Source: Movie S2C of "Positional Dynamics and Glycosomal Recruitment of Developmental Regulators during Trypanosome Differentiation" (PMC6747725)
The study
The authors follow signalling proteins in Trypanosoma brucei as "stumpy" bloodstream forms are triggered in vitro with cis-aconitate to become procyclic (tsetse midgut) forms. TbPIP39 is a phosphatase that promotes this differentiation.

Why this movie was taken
It is a live-cell check on antibody staining of fixed cells. Pleomorphic T. brucei EATRO 1125 AnTat1.1 parasites express TbPIP39 tagged at its N terminus with mNeonGreen (green, shows where TbPIP39 is). Parasites were restrained in a hydrogel for video microscopy. This sample was filmed 24 h after cis-aconitate was added to stumpy forms; companion movies show 0 h (S2A) and 2 h (S2B). Left panel: transmitted-light image, judged from its appearance; right panel: green fluorescence of the same field. There are 37 frames; no clock is printed and the frame interval is not given in the text available. The scale bar length is not stated for this movie; the 0 h companion caption gives 20 µm, which looks too large for this cell, so treat the scale as unknown.

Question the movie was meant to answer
Where in the living cell is TbPIP39 at 24 h after the differentiation trigger?

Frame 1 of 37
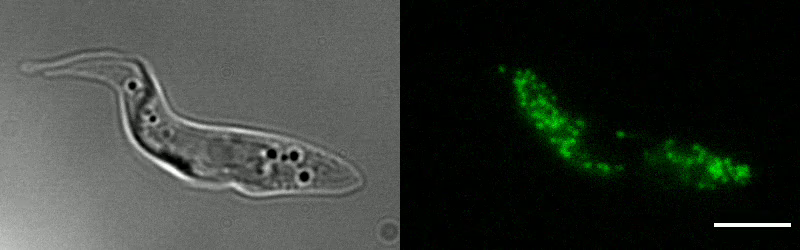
This is a single Trypanosoma brucei cell about a day into its switch from the bloodstream to the tsetse midgut form. Its narrow end is probably anterior, where the flagellum leads, and its blunt end posterior, the end nearer the flagellar pocket and kinetoplast. Stumpy forms are arrested transmission stages, and cis-aconitate starts their differentiation. From other work, the phosphatase TbPTP1 restrains this step by keeping TbPIP39 dephosphorylated and less active; the trigger relieves that brake. TbPIP39 also carries a C-terminal peroxisomal-type import signal, left exposed by the N-terminal mNeonGreen, that can direct it into glycosomes, organelles housing much of glycolysis. The experiment asks where the phosphatase resides once differentiation is well advanced.

Here, TbPIP39 is concentrated in dozens of small puncta in both halves of the cell body, rather than at one site near the flagellar pocket or evenly through the cytosol. Their number, size and spread fit glycosomes, though no organelle marker confirms it. A sparse zone mid-body overlaps a faint rounded area that is probably the nucleus, and the thin anterior tip is nearly empty. The dark refractile granules are fewer than the puncta, so most TbPIP39 must lie elsewhere. One frame cannot show whether the puncta move, or where TbPIP39 was earlier.

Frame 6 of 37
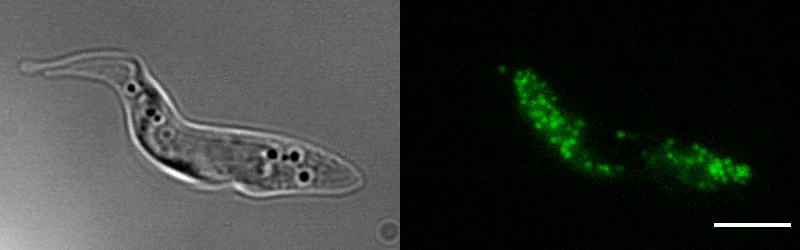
TbPIP39 stays in its puncta over this interval, with no visible shift to the cytosol, the flagellar pocket region or the sparse zone over the probable nucleus. The lone punctum beside that zone, the one toward the anterior tip and the short row along the body edge all persist nearly in place, so these are lasting structures rather than momentary fluctuations in a soluble pool. That fits TbPIP39 held in or on organelles such as glycosomes.

The anterior cluster changes shape as a group, bunching and blurring in the middle of the interval, then largely regaining its first arrangement. The attached flagellum is probably still flexing or slightly rolling the restrained body, carrying the organelles with it; late in the interval a second dark granule becomes visible beside an anterior one while the posterior granules barely move. Yet the cluster makes its first large swing, between frames 1 and 2, while the body outline hardly changes, so the two panels may not show the same instants. No punctum makes a clear long-distance run, though the unknown frame interval means slow or very fast transport could be missed.

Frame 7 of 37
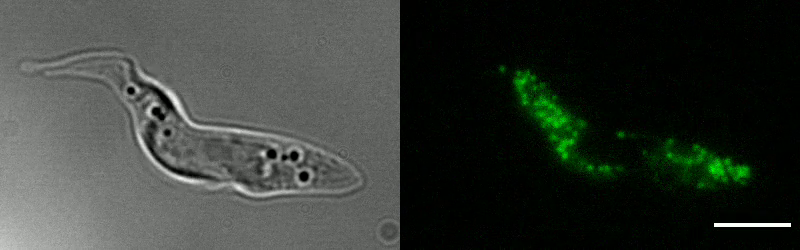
The front half of the cell flexes into an S-shape and probably rolls slightly within one frame step, while the back half stays almost still. The likely driver is the attached flagellum, whose beat deforms the anterior body even when the gel prevents swimming. The body margin bulges on the inner side of the bend, where a dark band appears, while the outer margin draws in beside the paired granules and the band along it thins there. The paired granules draw closer together, and a neighbouring granule, previously a faint ring, becomes sharp and dark, so it has probably shifted in depth rather than newly formed.

TbPIP39 remains punctate throughout. The anterior puncta shift only modestly for so large a change of outline, their middle moving toward the inner side, and the lone punctum, the one nearest the tip and the posterior cluster barely move. Movement confined to the flexing front still suggests that the body carries TbPIP39-bearing organelles, probably glycosomes, rather than the phosphatase relocating. Individual anterior puncta cannot be followed confidently, so small independent movements remain possible.

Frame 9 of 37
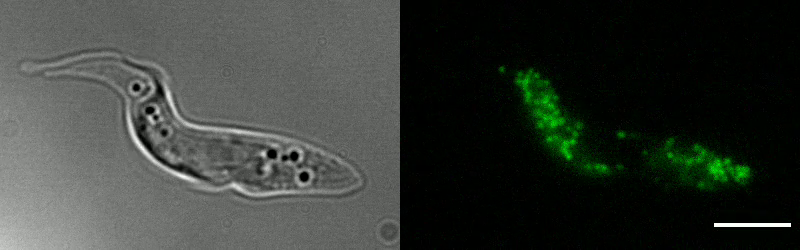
The front half of the cell holds its S-shape through frame 8, then unbends into one smooth curve, as expected if waves of the attached flagellum repeatedly flex and roll a body whose rear is held by the gel. The dark band on the inner edge retreats toward the anterior tip, the opposite band darkens and extends forward, and the paired granules separate again. The foremost granule shifts toward the inner edge, while the posterior granules stay put.

TbPIP39 remains in puncta. The front of the anterior cluster swings toward the inner side in the first step, then partly back in the second, whereas the zigzag chain at its rear end broadly keeps its shape and the lone punctum stays still. The puncta therefore move most while the outline is still held in its S, so the two panels probably do not show the same instants, and granules and puncta should not be matched one to one. Passive carriage of probable glycosomes still fits best; the row along the body edge blurs slightly and resolves again, with no sign of TbPIP39 release into the cytosol.

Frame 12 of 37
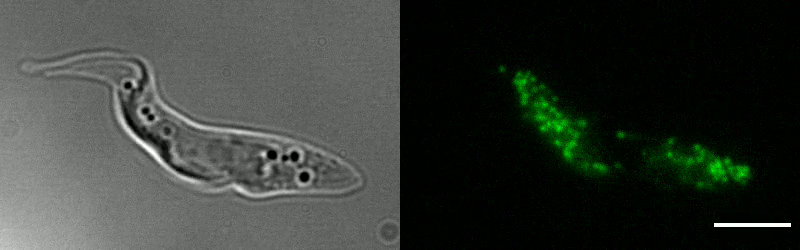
The front half of the cell keeps flexing against a nearly fixed rear. Its anterior body shifts toward the outer side of the bend, mostly in the first and last frame steps, and the inner margin relaxes into a shallower curve. The dark band along the outer edge develops a thickened kink that shifts back and forth, then lies closer to the anterior end. This is probably the attached flagellum and its adjoining membrane bending or crossing the body. With the frame interval unknown, these positions cannot give the direction of the beat. The paired anterior granules become similar in size and their neighbour fades to a ring, as expected if the body rolls and moves them in depth.

TbPIP39 remains in puncta. The anterior cluster spreads slightly, mainly in the first step, while the lone punctum and posterior cluster hold their places. The last body shift barely rearranges the puncta, which again suggests the channels are out of step. Nothing indicates TbPIP39 leaving its probable glycosomes.

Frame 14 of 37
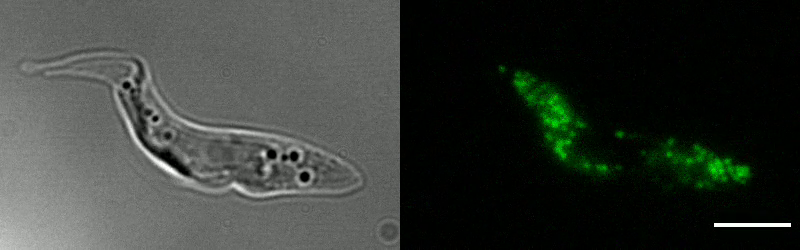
The anterior body begins another flex while the rear stays held by the gel. The dark band on its outer edge thickens and extends rearward, then thins toward the front, and the outer margin beside the anterior granules draws slightly inward. A bend of the attached flagellum and adjoining membrane probably passes along this side. The paired granules shrink and shift slightly toward the inner edge as their neighbour darkens, which suggests a slight roll.

TbPIP39 puncta hardly move in the first step, then shift sharply in the second: the middle of the anterior cluster swings toward the inner edge while its rear chain moves the opposite way, leaving the cluster bowed. Such coordinated, opposed shifts suit bending or rolling cytoplasm better than separate transport of each organelle. The puncta also smear together, probably from motion or depth change during exposure. The lone punctum and posterior cluster stay put and distinct, and the sparse nuclear zone stays dark, so the smearing does not look like release of TbPIP39 into the cytosol.

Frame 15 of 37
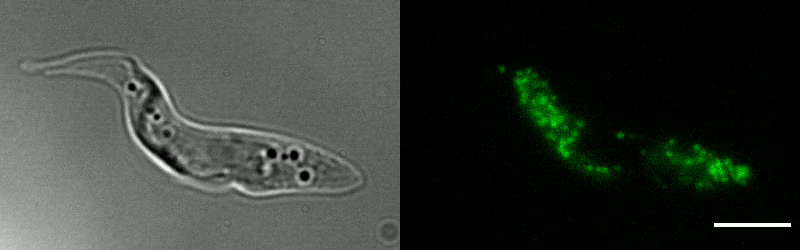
The anterior body swings toward the inner side of its bend while the rear stays held, the next phase of the flexing probably driven by the attached flagellum. Its outer margin draws in, the foremost granule moves the same way, and the sharp kink at the base of the thin tip softens. The outer dark band thins and retreats rearward as a broader one appears along the inner edge, so the flagellum and adjoining membrane have probably changed position, perhaps with some roll.

The middle of the TbPIP39 cluster swings back toward the outer side, opposite to the outline, undoing the bow of frame 14, while its rear chain shifts slightly inward and largely keeps its hooked shape. Puncta and outline again do not move together, so the panels probably show different instants and the cause of any one swing cannot be read from the outline beside it. Several smeared puncta, including the row along the edge, become distinct again. This rapid recovery supports blur from motion or depth change over TbPIP39 release. The lone punctum and posterior cluster remain in place.

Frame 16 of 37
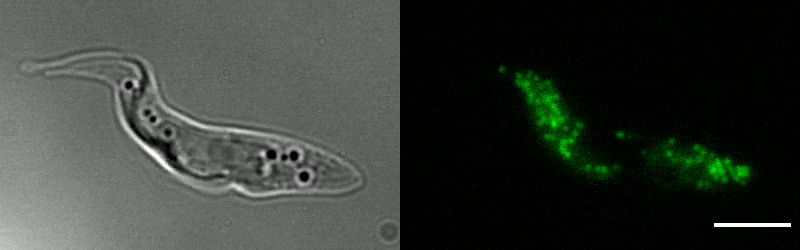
The anterior body swings back toward the outer side of its bend while the rear stays held, reversing the flex of frame 15. Its outer margin bulges out again, the foremost and paired granules shift less in the same direction, and the bend at the base of the thin tip sharpens. The inner dark band narrows and retreats toward that base, while the outer one extends forward and thickens into a kink beside the neighbouring granule, now clearly ringed. The attached flagellum and adjoining membrane have probably shifted across the body again, with slight roll or depth change.

The front of the TbPIP39 cluster tilts toward the inner side, opposite to the outline, and the middle shifts the same way by less, while the hooked rear chain, lone punctum and posterior cluster keep their places. The edge row blurs a little. These opposed movements again suggest that the two panels show different instants of a fast flexing motion. The TbPIP39-bearing structures, probably glycosomes, remain distinct through another flex, with no visible cytosolic release.

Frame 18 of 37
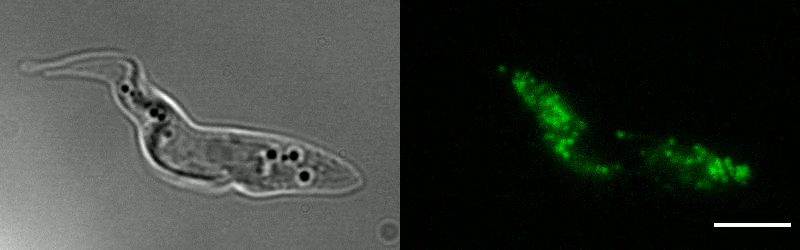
The anterior body makes another strong flex while the rear stays held, mostly in the second frame step. Its outer margin draws in to a concavity beside the paired granules as the opposite margin bulges, returning the front half to the S-shape of frames 7 and 8. The dark band now runs along the outer edge, crosses the body behind the paired granules and continues toward the tip on the inner side. This is the path expected of an attached flagellum and its adjoining membrane bending across the cell, though unlabelled contrast cannot prove it. The paired granules shift inward and darken as their neighbour loses its ring, so some roll or depth change is likely.

TbPIP39 puncta first spread slightly and separate, with the hooked rear chain straightening, then bunch inward as the hook returns. This inward shift happens to accompany the outline's, but the puncta were more open during the S of frame 7, so the bend and the bunching are not firmly linked. The edge row blurs, but the lone punctum and posterior cluster hold, and the nuclear zone stays dark, again favouring passively carried organelles over release of TbPIP39.

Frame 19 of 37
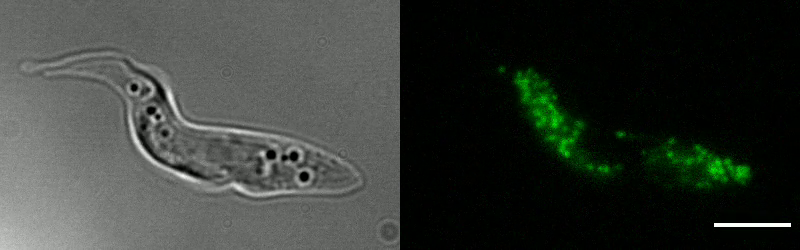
The anterior body unbends from the S-shape of frame 18 into one smooth curve while the rear stays held. The foremost part swings toward the inner side, carrying its granule with it, as the outer concavity beside the paired granules fills out. The dark band across the body is gone. It now lies mainly along the inner edge toward the tip, with a remnant on the outer edge near mid-body, so the attached flagellum and adjoining membrane have probably shifted sides as the bend changed. The foremost granule and the pair's neighbour become clearly ringed, suggesting some roll or depth change.

The middle of the TbPIP39 cluster moves outward while its front spreads toward the inner edge, broadly matching these body movements. The hooked rear chain keeps its shape, and the blurred edge row resolves again into distinct puncta. With the lone punctum and posterior cluster unmoved, TbPIP39 still appears carried on lasting structures, probably glycosomes.

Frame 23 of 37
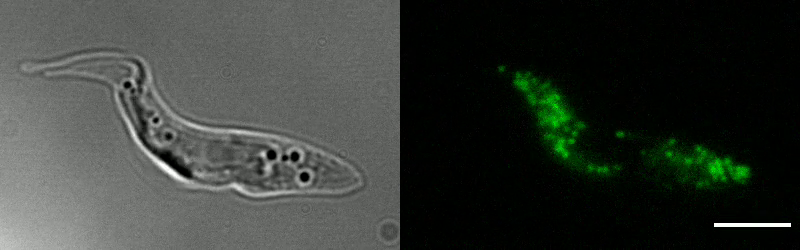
The anterior body straightens and shifts toward its outer side while the rear stays held, another phase of the flexing probably driven by the attached flagellum. The foremost granule now lies against the outer margin near the base of the tip, and the bulge on the opposite margin flattens. The dark band thins on the inner side and builds along the outer edge, thickest near mid-body by the end, so the flagellum and adjoining membrane have probably shifted again. The paired granules shrink and become hard to separate, consistent with roll or depth change.

The TbPIP39 cluster bunches at its middle, reopens over the next two steps, then bunches into nearly the same form. The outline meanwhile drifts steadily one way, so the puncta do not follow it step for step; the two panels probably catch a fast beat at different moments. Repeated, reversible rearrangement of the whole cluster still suits bending cytoplasm carrying the probable glycosomes, and is hard to explain by independent transport. Edge-row puncta blur and resolve again, while the lone punctum and posterior cluster hold, so TbPIP39 shows no sign of dispersing into the cytosol.

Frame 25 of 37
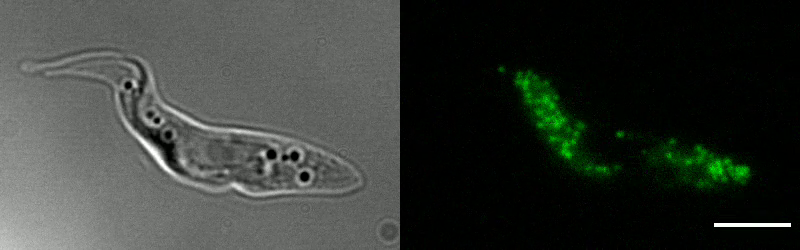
The anterior body makes a quick flex and return while the gel holds the rear, probably driven by the attached flagellum. Its front swings toward the inner side as a dark band lengthens along that edge, then swings back as the band retreats toward the base of the tip. The outer band also pulls off the margin into the body beside the pair's neighbour, so the flagellum and adjoining membrane have probably shifted across the cell. The paired granules separate clearly again, consistent with slight roll.

The middle of the TbPIP39 cluster opens and swings outward in the first step, opposite to the outline, then moves much less as the outline swings back. Puncta and outline again part company, so neither panel predicts the other here. Bunched puncta resolve into separate ones, although the edge row blurs. The lone punctum and posterior cluster stay put, supporting TbPIP39 on lasting structures, probably glycosomes.

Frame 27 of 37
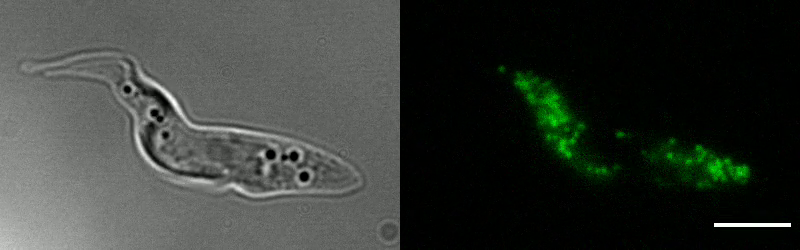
The anterior body flexes back into an S-shape much like those of frames 7 and 18, again while the rear stays held. Its outer margin first flattens, then draws in beside the paired granules as the opposite margin bulges. Meanwhile the dark band leaves the outer edge, crosses over the pair, partly hiding it, and reaches the inner edge, though its rear part still follows the outer edge to mid-body. This is probably the attached flagellum and its adjoining membrane sweeping across the cell. The pair shifts inward and darkens as its neighbour shrinks, suggesting roll or depth change. The repeated shape suggests a recurring beat, but unknown frame timing prevents estimating its frequency.

The TbPIP39 cluster first spreads into a looser arrangement, then bunches inward with the outline, as it did at frame 18. At frame 7, however, nearly the same outline accompanied an open cluster, so this bend does not reliably go with crowding. The puncta still move as a group and only where the body flexes, which supports passive carriage of probable glycosomes. The lone punctum, tip punctum and posterior cluster hold, with no visible spread into the cytosol or the sparse nuclear zone.

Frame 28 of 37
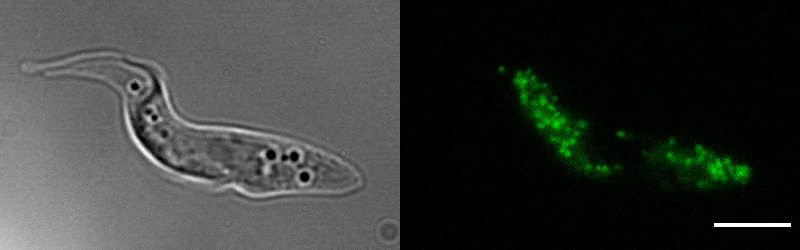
The anterior body unbends from its S-shape into a smoother curve while the gel still holds the rear, closely repeating the changes from frame 8 to 9 and from 18 to 19. The outer concavity beside the paired granules fills out as the opposite bulge flattens, and the foremost granule shifts toward the inner side and becomes clearly ringed. The dark band no longer crosses the body over the pair. It now lies as a narrow strip near the base of the tip on the inner side and a broader one along the outer edge, so the attached flagellum and adjoining membrane have probably moved on with the beat. The paired granules shrink and separate, consistent with slight roll.

The middle of the TbPIP39 cluster moves outward, and its crowded, smeared signal resolves into separate puncta. The hooked rear chain, lone punctum and posterior cluster barely change. Crowding relaxes in the same step as the bend, but the puncta are arranged differently from frame 9 despite a similar outline, so the coincidence should not be pressed. The return of distinct puncta after smearing still favours lasting structures, probably glycosomes, over TbPIP39 release.

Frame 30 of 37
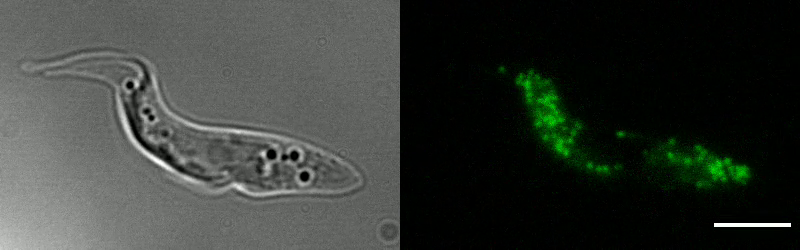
The anterior body swings toward the outer side of its bend while the gel holds the rear, mostly in the first frame step, another phase of the flexing probably driven by the attached flagellum. The foremost granule reaches the outer margin, and the body turns more sharply at the base of the tip. The inner dark band retreats toward that base as the outer one extends forward past the paired granules, so the flagellum and adjoining membrane have probably shifted across the cell again.

The middle of the TbPIP39 cluster first bunches inward, opposite to the outline, while its rear chain moves slightly outward. In the second step the middle swings back outward as the front tilts strongly inward, although the outline changes little. The puncta thus do not follow the outline step for step, and the two panels' relative timing remains uncertain. The edge row blurs, then resolves, and the lone punctum and posterior cluster stay put. Passive carriage of probable glycosomes still fits, with no visible TbPIP39 release.

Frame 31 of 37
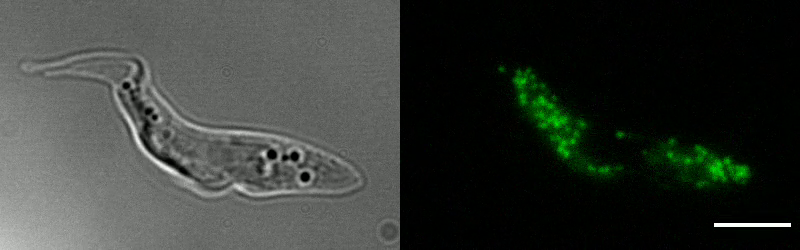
The anterior body starts to unbend while the gel holds the rear. Its outer margin draws in beside the paired granules, turning a bulge into a nearly straight edge, while the foremost granule shifts slightly further outward. The outer dark band thins and withdraws from the front, remaining thickest toward mid-body, so the attached flagellum and adjoining membrane have probably shifted again. The paired granules separate a little, with the rear one moving inward, which fits the local flex or a slight roll.

The TbPIP39 cluster straightens in a similar way: puncta along its front shift outward, while those in its middle and rear shift slightly inward. These opposed but graded shifts, matching the outline here, suggest a bending body carrying its probable glycosomes. Merged signal at the front and middle separates into clearer puncta. The edge row blurs slightly but persists, and the lone punctum and posterior cluster hold, so there is still no sign of TbPIP39 release.

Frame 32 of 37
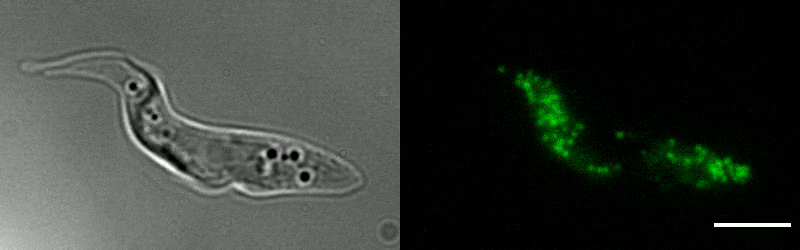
The anterior body bends the opposite way from frame 31 while the gel holds the rear. Its foremost part swings toward the inner side, carrying the foremost granule, which becomes clearly ringed. The outer margin beside the paired granules bulges outward again, restoring a smooth curve like that of frame 10. The dark band lengthens along the inner edge from the base of the tip and reaches across the body in front of the pair toward the outer edge, so the attached flagellum and adjoining membrane have probably swept across again. The front granule of the pair fades as the pair's neighbour darkens, suggesting slight roll or depth change.

The TbPIP39 puncta largely reverse their last shifts: those at the front and upper middle move inward, while those in the lower middle and rear chain move outward. Some merge or smear where the cluster crowds, but the edge row, lone punctum and posterior cluster hold. Such opposed, reversible shifts within one cluster again favour bending cytoplasm carrying probable glycosomes over TbPIP39 release, although the puncta at frame 10 were arranged quite differently under a similar outline.

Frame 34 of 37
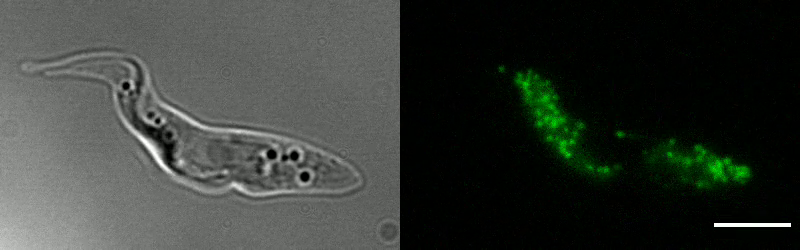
The anterior body straightens and shifts outward while the gel holds the rear, reaching nearly the shape of frames 17 and 25. The foremost part swings outward first, carrying its granule to the outer margin. The paired granules then edge inward as the inner margin beside them fills out. The inner dark band shrinks toward the base of the tip, while the outer one thickens, then moves forward and into the body behind the pair. The attached flagellum and its adjoining membrane are probably still sweeping across the cell.

The TbPIP39 cluster first straightens, its front shifting outward and its rear chain inward. It then partly reverses while the outline keeps straightening, and it ends unlike its arrangement at frame 17 despite the matching outline. The panels' relative timing therefore stays uncertain. Edge-row puncta blur and sharpen again, and the lone punctum and posterior cluster hold. TbPIP39 thus still appears to ride on lasting structures, probably glycosomes, with no visible spread into the cytosol.

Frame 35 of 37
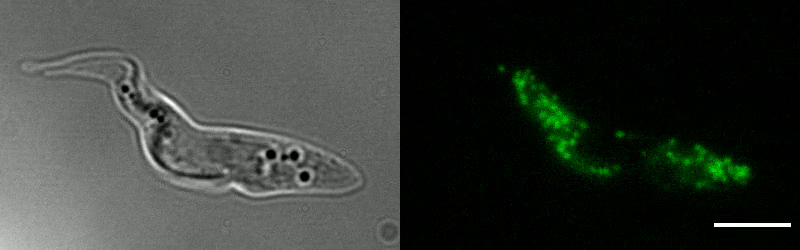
The anterior body snaps back into the deep S-shape within one frame step, closest to that of frame 18 and also seen at frames 7 and 27, while the gel still holds the rear. Its outer margin draws into a concavity beside the paired granules as the opposite margin bulges. The dark band leaves the outer edge there, crosses the body around the pair and continues toward the base of the tip; its rear part sharpens into a thin line along the outer edge to mid-body. This is probably the attached flagellum and adjoining membrane at a recurring stage of the beat, though sparse sampling could hide intervening cycles. The pair shifts inward and darkens as its neighbour fades, suggesting some roll or depth change.

The front of the TbPIP39 cluster swings outward and its puncta separate, while the middle shifts inward and the rear chain smooths its hook. The cluster is thus more open than under the S of frames 18 and 27, so a given bend does not fix the arrangement seen in the fluorescence. The edge row partly smears, but the lone punctum and posterior cluster hold and the nuclear zone stays dark, so passive carriage of probable glycosomes remains likelier than TbPIP39 release.

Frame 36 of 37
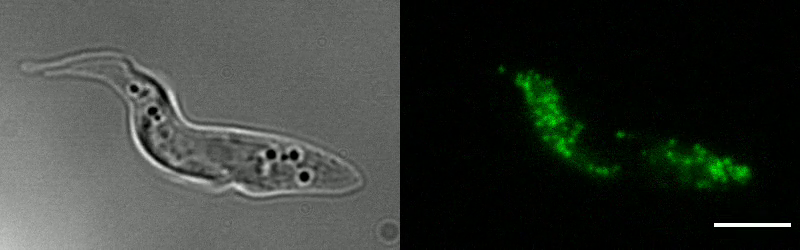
The anterior body relaxes its deep S into a smoother curve while the gel holds the rear, the fourth time this sequence appears (after frames 8, 18 and 27). The outer concavity beside the paired granules fills out, the opposite bulge moves forward toward the base of the tip, and the foremost granule swings inward and becomes clearly ringed. The dark band no longer crosses the body. One part now lies along the inner edge beside that granule, and the other hugs the outer margin to mid-body, as expected if the attached flagellum and its membrane have moved on with the beat. The S-shape has begun at intervals of eleven, nine and eight frames, a loose regularity that may partly reflect how sparse sampling falls on a faster beat; near 10 beats per second has been measured in optically trapped trypanosomes (PMC9536576).

The front of the TbPIP39 cluster swings strongly inward while its middle shifts slightly outward. The rear hook, lone punctum and posterior cluster largely hold. The arrangement differs from those at frames 19 and 28 after the same unbending, so the outline does not predict where the puncta lie. They nevertheless remain distinct, favouring lasting carriers, probably glycosomes, with no visible TbPIP39 release.

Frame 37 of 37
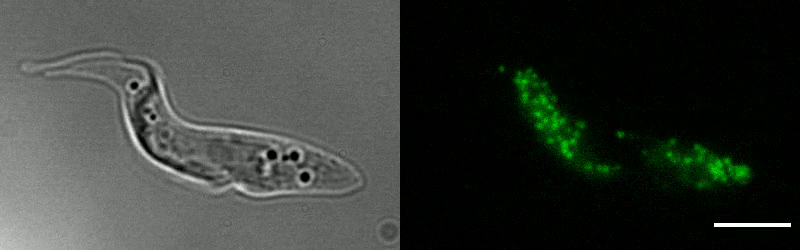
The anterior body swings toward the outer side of its bend while the gel holds the rear, as after frame 28. Its outer margin moves outward beside the paired granules, which shift the same way and shrink. The dark band leaves part of the inner edge, crosses between the foremost granule and the pair, then follows the outer edge to mid-body. The attached flagellum and adjoining membrane are probably still sweeping across the cell, with slight roll.

The TbPIP39 cluster's front and middle shift slightly outward, and a smeared streak near its rear hook resolves into separate puncta. The edge row, lone punctum and posterior cluster persist.

Throughout this movie, TbPIP39 stays in many lasting puncta in both halves of the cell, with no visible dispersal or gathering at the flagellar pocket region. This fits a glycosomal location at 24 h, but confirmation needs an organelle marker, and showing relocation needs the 0 h and 2 h movies.

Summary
Differentiating trypanosomes package much of their glycolysis, and proteins with suitable import signals, in glycosomes. In this cell, 24 h after cis-aconitate, TbPIP39 occupies dozens of small puncta (about 45 can be resolved) in both halves of the body. They are sparse around the probable nucleus and nearly absent from the anterior tip. This pattern lasts from frame 1 to 37, with only a slight fading of both halves together, probably bleaching; elapsed time is unknown.

The main activity is movement. The gel holds the rear while the front flexes, probably driven by the attached flagellum. The body bends into an S at frames 7–8, 18, 27 and 35 and relaxes in the next frame each time. Anterior puncta bunch, smear and reopen, shifting roughly nine times as far per frame as those in the posterior cluster or the lone punctum. Signal blurs and then resolves without visible spread into the cytosol, so TbPIP39 is probably carried passively on lasting organelles.

Puncta and outline do not move together at any fixed lag. Frames 17 and 34 share an outline but not a puncta arrangement, and outline shapes recur about every nine frames while the cluster nearly alternates from frame to frame. The panels probably sample a fast beat at different moments, so single swings cannot be matched between them.

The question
The movie answers partly. At 24 h, TbPIP39 in this living cell is clearly punctate and distributed through both halves of the body. Frames 1, 31 and 37 show this best; frames 14–15 show that anterior smearing is reversible. The number, spread and persistence of the puncta fit glycosomes, where other work places PIP39 (PMC6686227), but no marker here identifies them. In the companion movies, the 0 h cells carry a compact bright spot toward the posterior as well as strong signal in the front, and the 2 h cell still shows such a spot in most frames. Here the bright posterior signal resolves into several puncta. That fits loss of a periflagellar-pocket focus by 24 h, but these are different cells with different optics, the pocket is unmarked here, and a small pool there could be missed. Faint haze also leaves room for a minor soluble pool. Following one cell, or counting many, would be needed to show relocation.

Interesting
1. A fixed notch in the body margin, about a third of the cell length from the posterior end, lies where the outer dark band ends. It could mark the flagellum's exit, perhaps moved toward the nucleus as expected in procyclic remodelling. Confidence is low: it could be a fold or gel contact. Flagellar, pocket and kinetoplast markers would test this.

2. The posterior puncta and lone punctum stay put while anterior puncta shift as a group. Glycosomes may be tethered or confined by the cytoskeleton, with little directed transport. Confidence is moderate for the immobility, low for tethering, and the mismatch between panels means carriage by the beat is inferred, not seen. Faster, truly simultaneous two-channel imaging, and cells with a paralysed flagellum with and without microtubule disruption, would test it.

3. Puncta differ in brightness, with a bright group near the posterior end. TbPIP39 loading could vary between glycosomes, or organelles could be clustered or differ in depth. Confidence is low that loading varies. Super-resolution ratio imaging against a second glycosomal protein would separate these possibilities.

